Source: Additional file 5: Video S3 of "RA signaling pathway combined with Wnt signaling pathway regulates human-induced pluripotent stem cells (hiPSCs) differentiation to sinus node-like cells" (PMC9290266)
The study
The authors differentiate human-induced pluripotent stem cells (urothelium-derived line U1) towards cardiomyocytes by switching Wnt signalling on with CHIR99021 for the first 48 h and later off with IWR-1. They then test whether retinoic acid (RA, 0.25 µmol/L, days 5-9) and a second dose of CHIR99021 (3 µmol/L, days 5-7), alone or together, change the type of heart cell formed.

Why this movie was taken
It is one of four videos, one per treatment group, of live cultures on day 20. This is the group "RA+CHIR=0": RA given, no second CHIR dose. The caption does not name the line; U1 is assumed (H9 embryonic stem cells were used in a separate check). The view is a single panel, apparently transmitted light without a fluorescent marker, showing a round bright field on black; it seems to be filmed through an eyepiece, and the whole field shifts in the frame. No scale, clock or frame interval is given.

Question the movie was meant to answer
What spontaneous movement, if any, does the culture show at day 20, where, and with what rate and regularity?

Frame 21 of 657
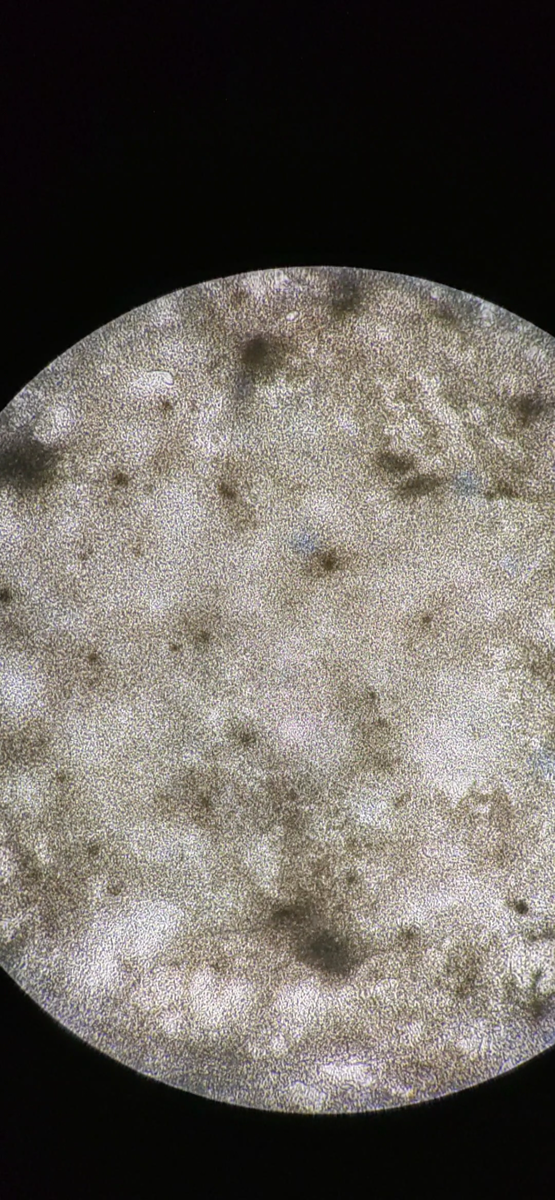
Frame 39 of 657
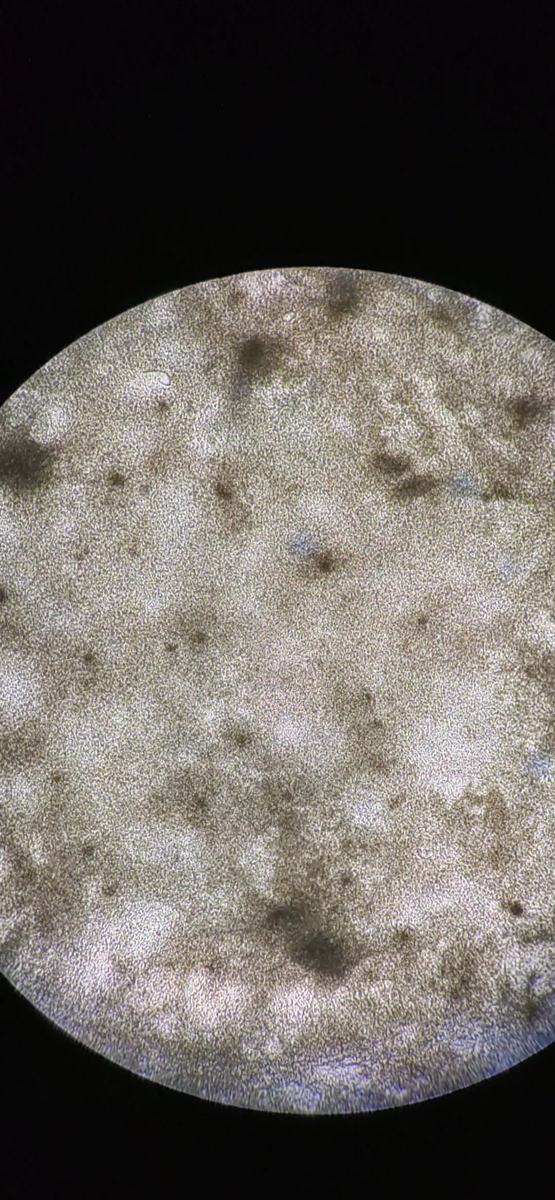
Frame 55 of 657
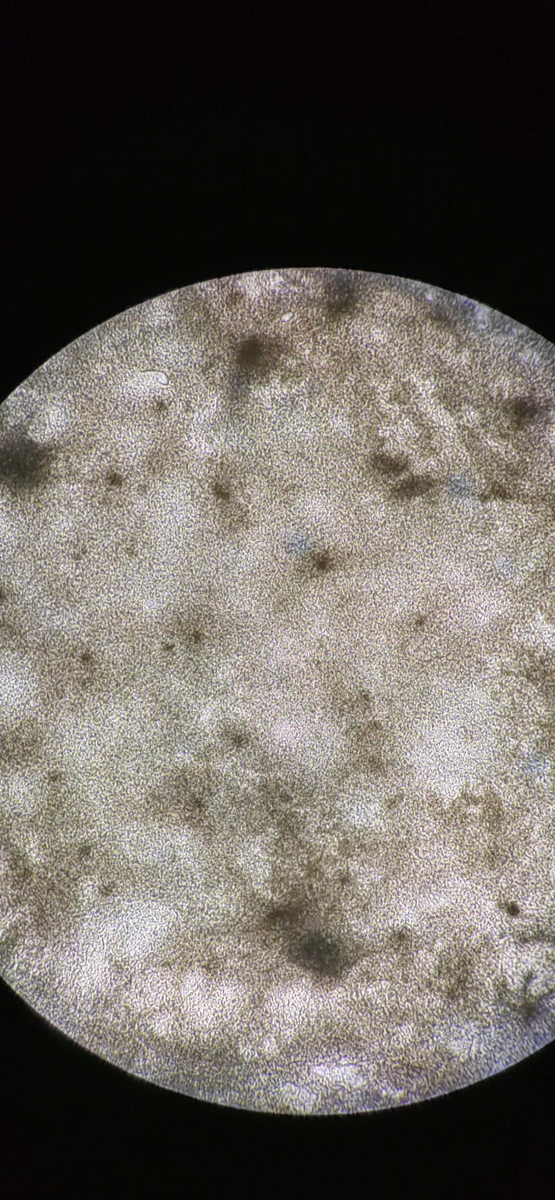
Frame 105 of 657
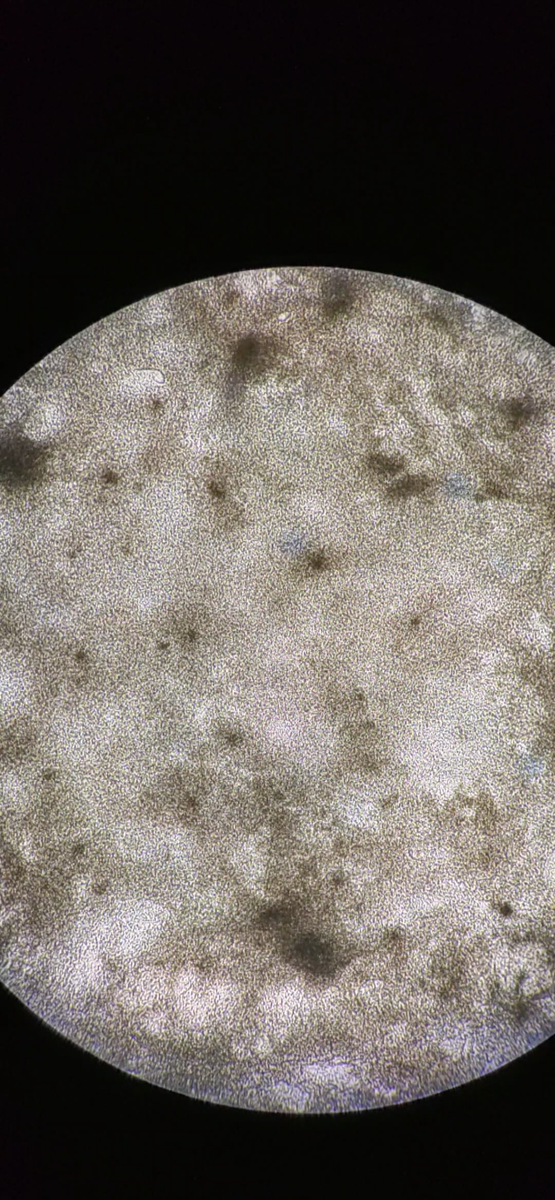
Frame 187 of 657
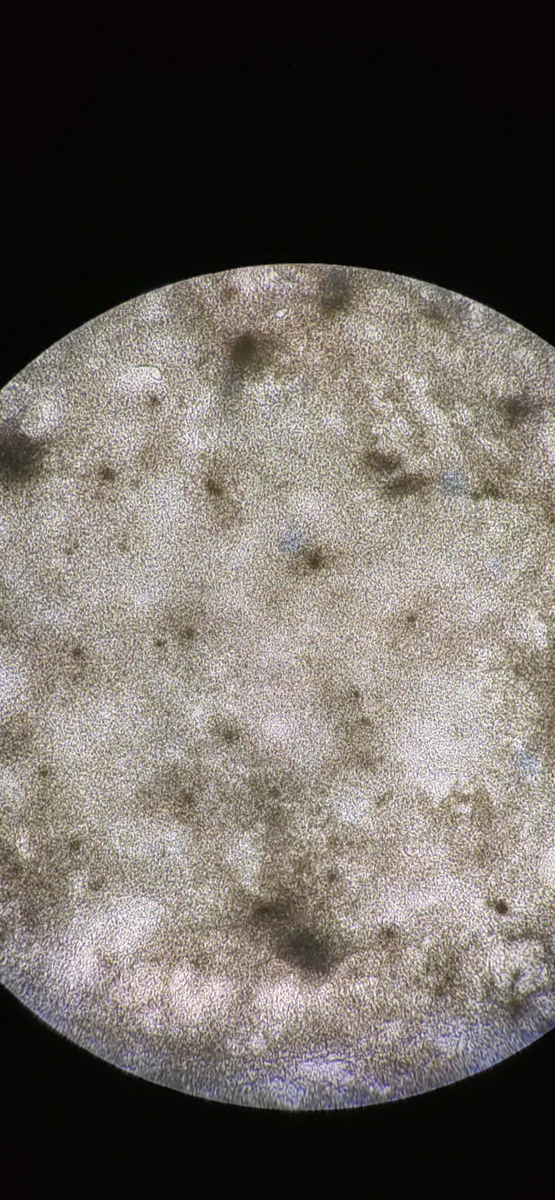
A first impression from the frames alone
The contraction wave appears to travel one way round a closed path, taking one beat per turn, with no external pacing. In the notes' frame-by-frame tracking, regions move in a fixed order and the wave gets back to the rim side just as the next twitch starts, every 18.6 frames. A single pacemaker would normally send waves both ways round an obstacle, and they would collide on the far side. One-way circulation instead points to spontaneous, stable re-entry (a rotor) in retinoic-acid-treated human muscle. The background only asks about rate and regularity, so this would be a different kind of rhythm. The return leg moves faintly and only displacement is seen. Passive tugging, or a rim pacemaker with a one-way detour, remains possible. The contact sheets are sampled close to one beat period, so they cannot show the rotation by themselves.

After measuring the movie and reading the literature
Heart-cell beat circles one spot without stopping
In one retinoic-acid-treated dish of human stem-cell-derived heart cells (1 of 4 dishes filmed, 3 of them readable), each beat is a contraction wave that turns counterclockwise around one fixed spot beside a dark clump, in all 6 of 6 successive windows of about five beats; this looks like a self-sustaining circular wave, though no electrical test was made.

What could not be tested comes first: there is no voltage or calcium signal, no extra stimulus and one dish, so re-entry is inferred from mechanical motion. The one causal test the film allows, whether beat-to-beat jitter passes round the circuit, was not decisive.

A sheet of heart muscle driven by a pacemaker starts each beat at one place, spreads outward and then rests. In re-entry there is no starting place: the wave circles and re-excites tissue it left one turn earlier. The first reader proposed the second for this dish, and the pixels support it.

I registered the hand-held film, measured tile displacements and folded it at the beat. The period is 18.58 file frames, and 30 cycles vary with an SD of 0.12 frame. A band of movement leaves the lower right and sweeps up and left to the top, while a weaker limb runs under the large dark clump and back to the right. The timing map has one singular point, at the clump's right edge, around which timing runs through one full counterclockwise cycle. It is there in 2 of 2 film halves and 6 of 6 windows of about five beats. Eight of eight sectors around it move in order and close after one period. Brightness change, without motion vectors, finds the same point.

The return leg is not simply dragged: from 4 to 10 frames it moves about twice as fast as the tissue between it and the active front, although at 2-4 frames it cannot be separated. Neither readable sister dish, CHIR=0 or RA+CHIR=3, has a singular point; CHIR=3 could not be read.

Against this reading, one of five camera corrections, referenced partly to the beating top, lost the point, and winding alone arises by chance in 7 of 8 wrong-period folds, though with many singular points instead of one. The main rival is a pacemaker near the cropped right rim plus a one-way detour lasting exactly one period. I put re-entry at about 80%.

The paper cites the movie only for beating frequency. Its Fig. 4 shows low Cx43 mRNA in this group, a plausible but untested cause; the RA+CHIR=3 dish, also low, shows no rotor. Re-entry in human stem-cell-derived heart tissue is known, spontaneous in rings and pacing-induced in atrial sheets. This is a new instance of a known kind. Its practical point is that beat rate in such a dish may report a circuit's turning time, not pacemaker function.

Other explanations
(1) A pacemaker near the right rim plus a one-way detour that happens to end just as the pacemaker fires: about 13%. For: the same averaged map if path time equals the period; right edge of the tissue is cropped; jitter did not pass clearly across the return leg. Against: no sector of the loop emits waves both ways, no collision line, and the match holds in 6 of 6 windows.
(2) Passive tugging by a distant active patch: about 3%. For: at 2-4 frames the leg is not quieter-surrounded. Against: from 4 to 10 frames the leg below the clump moves about twice as fast as tissue between it and the active front, and burst times advance steadily.
(3) Camera shake, affine correction or sampling artefact: about 2%. For: one discordant model. Against: four of five models and the brightness method agree, and two readable sister dishes show none.
(4) Ordinary wave from one focus in the field: about 2%. Against: one focus gives no net winding; RA+CHIR=3 and CHIR=0 show what ordinary spread looks like.

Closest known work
Nearest, passages opened: PMC7070090: spontaneous re-entrant waves in hiPSC-cardiomyocyte tissue rings, up to 4 Hz, by calcium imaging. Same: human iPSC muscle, unpaced, stable one-way circulation. Differs: engineered ring with a hole, no RA.
PMC5509676 (passages opened): human ES-derived atrial sheets beat from one focus; stable rotors round an anchor follow rapid pacing (cycle 312 ms). Differs: induced, faster, optically mapped. It cites Kadota 2013 on re-entry in human pluripotent cardiac sheets (seen in its reference list only; not opened).
PMC10373292 (passages opened): RA-derived atrial iPSC monolayers form stable rotors after 10 Hz burst pacing. Differs: induced, later.
PMC7210299 (passages opened): late-transferred iPSC-cardiomyocytes show wavefront instability with possible re-entry.
PMC4452796 (not opened; abstract): spontaneous re-entry in neonatal rat monolayers, more on glass than PDMS.
LEFT AS NEW: an unpaced, single-rotor pattern in an unpatterned RA-treated human culture, read from brightfield motion in a dish the authors scored only for beat rate.

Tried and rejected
- Affine fit to all tiles as the only camera correction: kept as a comparison, because the right rim patch drives it.
- Divergence (strain) amplitude map: too noisy for timing.
- Beat-by-beat jitter passed from sector to sector, to separate a circuit from a focus with a detour: not decisive; jitter only 0.05-0.10 frame.
- Winding number alone: rejected, since wrong-period folds often give it by chance.
- CHIR=3 movie as a control: rejected, map dominated by whole-field motion.
- Comparing beat regularity between dishes: not used, because intervals were extracted differently.
- First run of the folding script returned no output and was rerun.

